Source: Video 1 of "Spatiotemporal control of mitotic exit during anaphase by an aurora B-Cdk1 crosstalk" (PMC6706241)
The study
The authors film dividing Drosophila, mouse and human cells to ask how the mitotic kinase Cdk1, its partner Cyclin B1 and the kinase Aurora B relate to the timing of exit from mitosis.

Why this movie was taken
It is part of the basic description of Cyclin B1 in otherwise untreated cells. One cultured Drosophila S2 cell, on a concanavalin A-coated dish at 25°C, is filmed through mitosis, starting around nuclear envelope breakdown. It stably expresses Cyclin B1-GFP (green; mild copper-induced expression) and mCherry-α-tubulin (magenta; microtubules). There is no chromosome marker; the authors use exclusion of soluble tubulin from the nucleus as their sign of nuclear envelope reformation. Left: both channels merged. Right: one channel in inverted greyscale (dark = more signal), unlabelled but probably Cyclin B1-GFP. Spinning-disc confocal, 100x objective, z-stacks with 1 µm steps every 30 s. Printed clock is min:sec, 00:00 to 46:30; many file frames are repeats. No scale bar.

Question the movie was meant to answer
Where is Cyclin B1-GFP in the cell, and how do its amount and location change over the course of mitosis?

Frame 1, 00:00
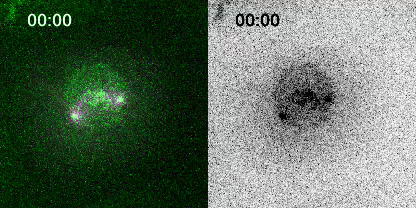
This S2 cell is entering mitosis, a state driven by Cdk1, which is active only when bound to a cyclin such as Cyclin B1. From other work, Cyclin B1 builds up before division and moves into the nucleus around envelope breakdown. Once kinetochores are properly attached, the spindle checkpoint is silenced, and APC/C-Cdc20 ubiquitinates Cyclin B1 for destruction by the proteasome. Cdk1 activity then falls, allowing anaphase, cytokinesis and nuclear reassembly. The GFP fusion reports where Cyclin B1 is and roughly how much remains, so the movie can show whether it disappears completely, and where and when.

The cell is now around envelope breakdown, with its cyclin not yet destroyed. Cyclin B1 fills a rounded central region, probably the nuclear space, above a fainter surrounding cytoplasm. It is most concentrated at two foci that coincide with tubulin, so these are the separated centrosomes, already nucleating microtubules along an arc between them. A patchy cluster of Cyclin B1 lies between the centrosomes, probably on chromosomes or kinetochores, though without a chromosome marker early spindle binding is also possible. The greyscale pattern matches the GFP, supporting its identity as Cyclin B1. A finished bipolar spindle is not yet evident.

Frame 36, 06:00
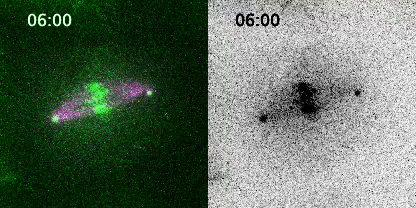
The cell has built a bipolar spindle and is moving into a metaphase-like arrangement, with Cyclin B1 still abundant. The rounded nuclear pool of Cyclin B1 fades into its surroundings within about two minutes, as expected once the envelope becomes permeable and soluble protein mixes with cytoplasm. The centrosomes meanwhile move to roughly twice their original separation, mostly in the first three minutes, probably pushed by motors and growing microtubules. The initially bowed spindle then straightens.

Between its two half-spindles, Cyclin B1 gathers from a patchy band along the spindle into a bright, clumpy plate across it by about 04:00. This favours chromosomes or kinetochores congressing to the equator over simple spindle binding, since tubulin is strongest toward the poles and Cyclin B1 is only faint there. The brightening probably reflects recruitment and compaction rather than new synthesis. Centrosomes keep their Cyclin B1, and no sister separation is evident, so Cdk1 activity is presumably still high.

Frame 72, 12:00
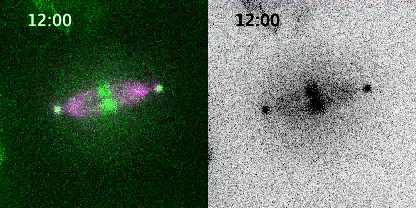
The cell is holding in metaphase, with Cyclin B1 kept at both its main sites. The Cyclin B1 plate stays midway between the half-spindles for all six minutes; its clumps shift and vary in brightness but never split toward the poles. Centrosomal Cyclin B1 persists, the half-spindles carry a weaker pool about one and a half times the cytoplasm flanking them, and the diffuse pool stays within several percent of a constant level. Wholesale destruction has therefore not visibly begun, and Cdk1 is probably still active enough to block anaphase. This steadiness also means that bleaching is slight so far. Some kinetochores may still be maturing their attachments and sustaining the checkpoint, but this movie cannot show that directly.

The spindle is close to a steady length: the centrosomes move apart by less than a tenth, mostly by 07:00, as expected when outward and inward motor forces balance while microtubules turn over. A small gap separates one centrosome from the main tubulin mass by about 08:00 and the other by about 10:00, suggesting looser attachment to the poles. Cyclin B1 stays with the centrosomes, so its focus there probably reflects centrosome binding rather than dense polar microtubules.

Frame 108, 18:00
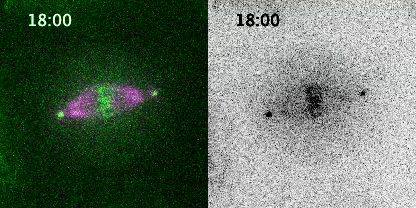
The cell is still in metaphase, but it has begun to lose Cyclin B1, first at the equatorial plate and then more widely, probably the first sign that it is preparing for mitotic exit. The once solid plate dims by about a tenth from 14:00, then faster from about 16:30, and by 18:00 it is thin, granular and about a third weaker than at 13:00. The diffuse pool holds steady until about 16:00, then drops by about 15% by 18:00. One centrosome loses much of its Cyclin B1 abruptly at 17:00 while its tubulin stays visible, so a tilt out of focus does not readily explain that drop; the other keeps a bright focus.

The earlier steadiness of the diffuse pool argues against bleaching. Loss at several sites fits early APC/C-Cdc20 destruction after checkpoint silencing. The first dimming of the plate could instead be kinetochores shedding Cyclin B1 as attachments mature; in human cells, Mad1 complexes hold it at unattached kinetochores and it leaves on attachment (PMC6446853). Enough Cdk1 activity presumably remains to block anaphase, because the plate has not split and the half-spindles keep their arrangement. The centrosomes end slightly closer together, by under a tenth, so the spindle is not undergoing anaphase elongation.

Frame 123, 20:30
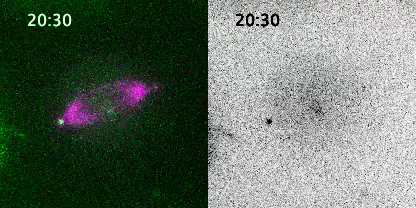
The cell is now destroying Cyclin B1 in bulk and appears to be starting anaphase. The loss that began in metaphase steepens after 19:00: the equatorial plate is still distinct then, breaks into faint grains by 19:30, and is reduced to one weak patch by 20:30. The diffuse pool falls from about 83% of its metaphase level at 19:00 to 61% at 20:00 and just under half at 20:30, so Cyclin B1 is not simply leaving chromosomes for the cytoplasm. The fall is also too abrupt for bleaching alone, and probably reflects APC/C-Cdc20 acting after checkpoint silencing.

One centrosome keeps a clear Cyclin B1 focus, suggesting a slower-degraded or protected pool. The other disappears briefly at 18:30 together with its tubulin, so that flicker is probably focus, then returns and fades by 20:30. In earlier fly work Cyclin B vanished from the spindle poles before the chromosomes (PMC11445581); the two centrosomes here do not share one such order.

Meanwhile the half-spindles draw into dense polar masses and leave a tubulin-poor equator from about 20:00, while the centrosomes separate only slightly. This fits kinetochore fibres shortening as sister chromatids part, though without a chromosome marker that is inferred. A substantial part of the Cyclin B1 therefore probably persists into early anaphase.

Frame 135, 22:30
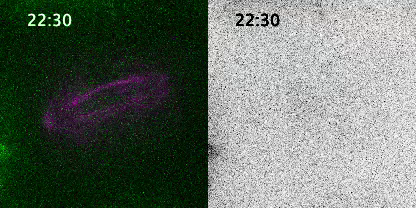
The cell is in anaphase and clears nearly all visible Cyclin B1 while its chromosomes are probably still separating. The last equatorial patch is gone by 21:00, the centrosomal focus fades and disappears by 21:30, and the diffuse pool falls steadily from nearly half its metaphase level at 20:30 to about 30% at 21:30 and 10% at 22:30. The centrosomal pool therefore does not outlast the diffuse one, weakening my suggestion that it is protected. A neighbouring cell at the field edge keeps its signal, which argues against general bleaching and favours continued APC/C-driven destruction after anaphase onset.

The dense polar tubulin masses thin into outer caps by 21:30 and then fade, as expected if kinetochore fibres are shortening. From 21:30 the spindle lengthens, ending roughly a quarter longer, and by 22:30 long bundles span its middle. This is anaphase B elongation, probably driven by motors sliding antiparallel microtubules as falling Cdk1 activity lets phosphatases reverse its phosphorylations. Because the spindle is already elongating while diffuse Cyclin B1 is still detectable, anaphase B does not wait for its complete removal.

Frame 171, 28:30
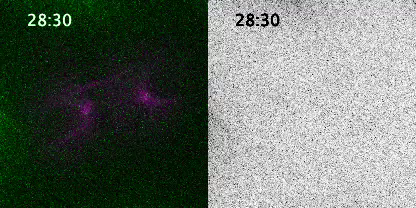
The cell has passed from anaphase B into a telophase-like state, and the last diffuse Cyclin B1 sinks into background by about 23:30 to 24:00, as the spindle reaches full length. No pool reappears at centrosomes, midzone or chromosomes, while neighbouring cells still show signal at the field edges. Low Cdk1 activity is therefore probably being maintained by continued APC/C activity, now perhaps with Cdh1, and by phosphatases.

The spindle lengthens by only about another tenth, mostly by 23:30, then stops. By 24:30 its poles are curved caps and its midzone a narrow bundle, as expected when antiparallel microtubules gather into a central spindle. Weakly labelled gaps between caps and bundle may mark daughter chromatin.

From 26:30 the central bundle breaks up, and two tubulin foci with spreading arrays form, just over two-fifths of the former pole separation apart by 28:30. One pole can be followed inward, so the foci are probably centrosomes repositioning, although regrouped midzone microtubules are possible. By 28:00 to 28:30 a rounded tubulin-poor area lies on the outer side of each focus. These are probably daughter chromatin or nuclei starting to exclude tubulin, but are not yet enclosed by cytoplasmic tubulin all round. No furrow is evident, so cytokinesis cannot be judged.

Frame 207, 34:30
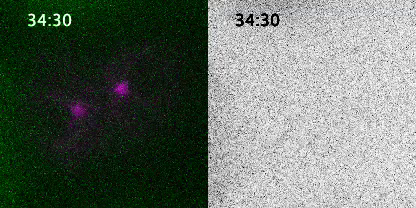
The cell is rebuilding its nuclei on the way out of mitosis while Cyclin B1 stays near background. A rounded area poor in tubulin persists on the outer side of each of the two tubulin foci, and from about 31:00 to 33:00 a fainter tubulin haze surrounds first one and then the other. Such lasting exclusion on both sides fits a pair of re-forming daughter nuclei keeping soluble tubulin out, although there is no chromatin or envelope marker. It becomes clear only after Cyclin B1 has gone, as expected if low Cdk1 activity is needed for envelope reassembly.

The foci, lying between the two nuclei, move together until 30:30, reaching about 55% of their separation at 28:30, then drift apart more slowly to about 80%. The long bundle running alongside them fades by about 31:30, and their spreading arrays thin as the foci become compact and round. Each focus is paired with one nucleus, which favours daughter centrosomes over regrouped midzone microtubules. They are perhaps pulled or pushed by their own arrays as the spindle is dismantled.

No Cyclin B1 accumulates at either focus, as expected if APC/C-Cdh1 keeps removing new cyclin, while neighbouring cells still show it. No furrow can be identified, so cytokinesis remains unproven.

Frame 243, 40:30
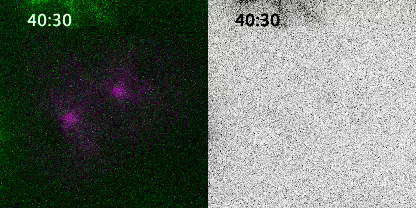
The cell now looks interphase-like: a tubulin array surrounds each of its two probable centrosomes, a probable daughter nucleus lies beyond each, and Cyclin B1 stays near background. The rounded tubulin-poor areas remain on the outer sides of the foci through most of this interval, most clearly from about 37:00 to 40:00, so their exclusion of tubulin is lasting rather than a passing gap between bundles. This strengthens the case that nuclear envelopes have re-formed.

The tubulin haze around the foci steps up by about a third between 35:30 and 36:00 and then stays level or declines slightly. Such a sudden change across the cell, with little change at the foci themselves, is more likely a shift in focal plane than microtubule regrowth. With Cdk1 activity low, microtubules generally become longer and more stable, but this movie does not show them regrowing here. The foci move about 15% farther apart, mostly after 38:30, and stay as two separate arrays, as expected of daughter centrosomes.

No clear Cyclin B1 returns to either focus or the space around them, whereas neighbouring cells with strong signal extend into the field edges. Detection therefore still works, and the absence is specific to this cell, consistent with continuing APC/C-Cdh1 activity. No furrow can be resolved.

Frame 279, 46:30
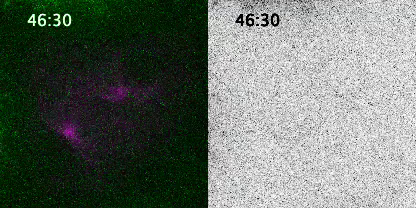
The cell appears to have exited mitosis and is still reshaping its microtubule arrays, with no clear sign of Cyclin B1 returning. Its two tubulin foci stay nearly equally far apart until 42:30, then separate steadily, ending about a sixth farther apart than at 40:30, mainly because one moves outward. The other focus loses its compact shape, and its array stretches sideways by 45:30 to 46:30. Such asymmetric motion fits daughter centrosomes moved by their own microtubules and motors better than renewed spindle elongation.

A rounded tubulin-poor area still lies beside the array of the stationary focus, with tubulin haze around it, as expected of a re-formed daughter nucleus. Beside the moving focus, tubulin thins sharply on the outer side and the dark area is no longer closed off, so that nucleus can no longer be told from the cell's edge. Cytokinesis is unresolved.

Cyclin B1 remains near background for about 24 minutes after its loss, while neighbours still show some signal. This fits continued APC/C-Cdh1 activity keeping Cdk1 low. Overall, Cyclin B1 starts to fall in late metaphase, is still substantial at the probable start of anaphase, and disappears as the spindle elongates, before nuclei become recognisable. Undetectable traces remain possible.

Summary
Cyclin B1 activates Cdk1 and holds the cell in mitosis until APC/C-Cdc20 targets it for proteasomal destruction. At 00:00, around envelope breakdown, this S2 cell holds Cyclin B1 in a probable nuclear pool, at both centrosomes and in a central cluster. By 06:00 the nuclear pool has dispersed, a bipolar spindle has formed, and Cyclin B1 marks an equatorial plate, probably chromosomes or kinetochores. These pools and a weaker spindle pool persist through metaphase. The plate dims from about 14:00, the diffuse pool starts to fall after about 16:00, and the loss steepens from 19:00. The half-spindles draw poleward from about 20:00, with over half of the diffuse Cyclin B1 left, and the spindle elongates from 21:30 as the rest is removed. Falling Cdk1 activity then presumably lets phosphatases drive exit. A central bundle forms by 24:30 and breaks up from 26:30. Two tubulin foci, probably the daughters' centrosomes, then approach until 30:30 and separate again. Rounded tubulin-poor areas, probably re-forming nuclei, appear beside them from about 28:00 and are surrounded by tubulin haze by about 33:00. Cyclin B1 stays near background to 46:30. Cytokinesis could not be established.

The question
The movie answers the question clearly for the visible pattern, but only partly for amount and exact timing. Cyclin B1 occupies the probable nuclear space, centrosomes and a central cluster at 00:00, then the equatorial plate, centrosomes, cytoplasm and, more weakly, the spindle at 12:00. The diffuse pool is steady until about 16:00, then falls to about 85% of its metaphase level at 18:00, 60% at 20:00, 30% at 21:30 and 10% at 22:30, reaching background by about 24:00. The plate fragments by 19:30, its last patch is gone by 21:00, and the last centrosomal focus is gone by 21:30. The long steady phase and the signal in neighbouring cells argue against general bleaching. Destruction therefore probably continues through anaphase, ending before nuclei become recognisable, though anaphase onset is inferred from tubulin. The plate and centrosomes nearly saturate the display, so their losses are less exact. Chromosome binding, low residual levels and what Cyclin B1 does there remain untested in this one cell.

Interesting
1. The plate loses Cyclin B1 from about 14:00, while the diffuse pool stays level until about 16:00. Kinetochores may release Cyclin B1 as attachments mature, or destruction may start locally; in human cells, chromosomes promote its binding to the APC/C (PMC11445581). The dimming is fairly secure and its cause is not. Imaging with kinetochore and Mad1 markers, with and without proteasome inhibition, would separate release from destruction.

2. Centrosomes keep Cyclin B1 at 12:00 despite gaps between them and the main spindle, suggesting that they bind it without dense polar microtubules. They then lose it unequally: one drops at 17:00, while the other outlasts the plate. I am moderately sure, since faint microtubules may bridge the gaps and this is one cell. Depolymerising microtubules, or depleting candidate centrosomal anchors, would test the binding.

3. Two tubulin foci form after the central bundle breaks up, approach until 30:30, then separate without regaining clear Cyclin B1. Each lies beside a probable daughter nucleus, on the side facing the other nucleus. They are probably daughter centrosomes moved by their own arrays, possibly after the spindle's outward push is lost. I am fairly sure of their identity and unsure of the mechanism. A centrosome marker, a membrane marker and dynein or kinesin depletion would test both.

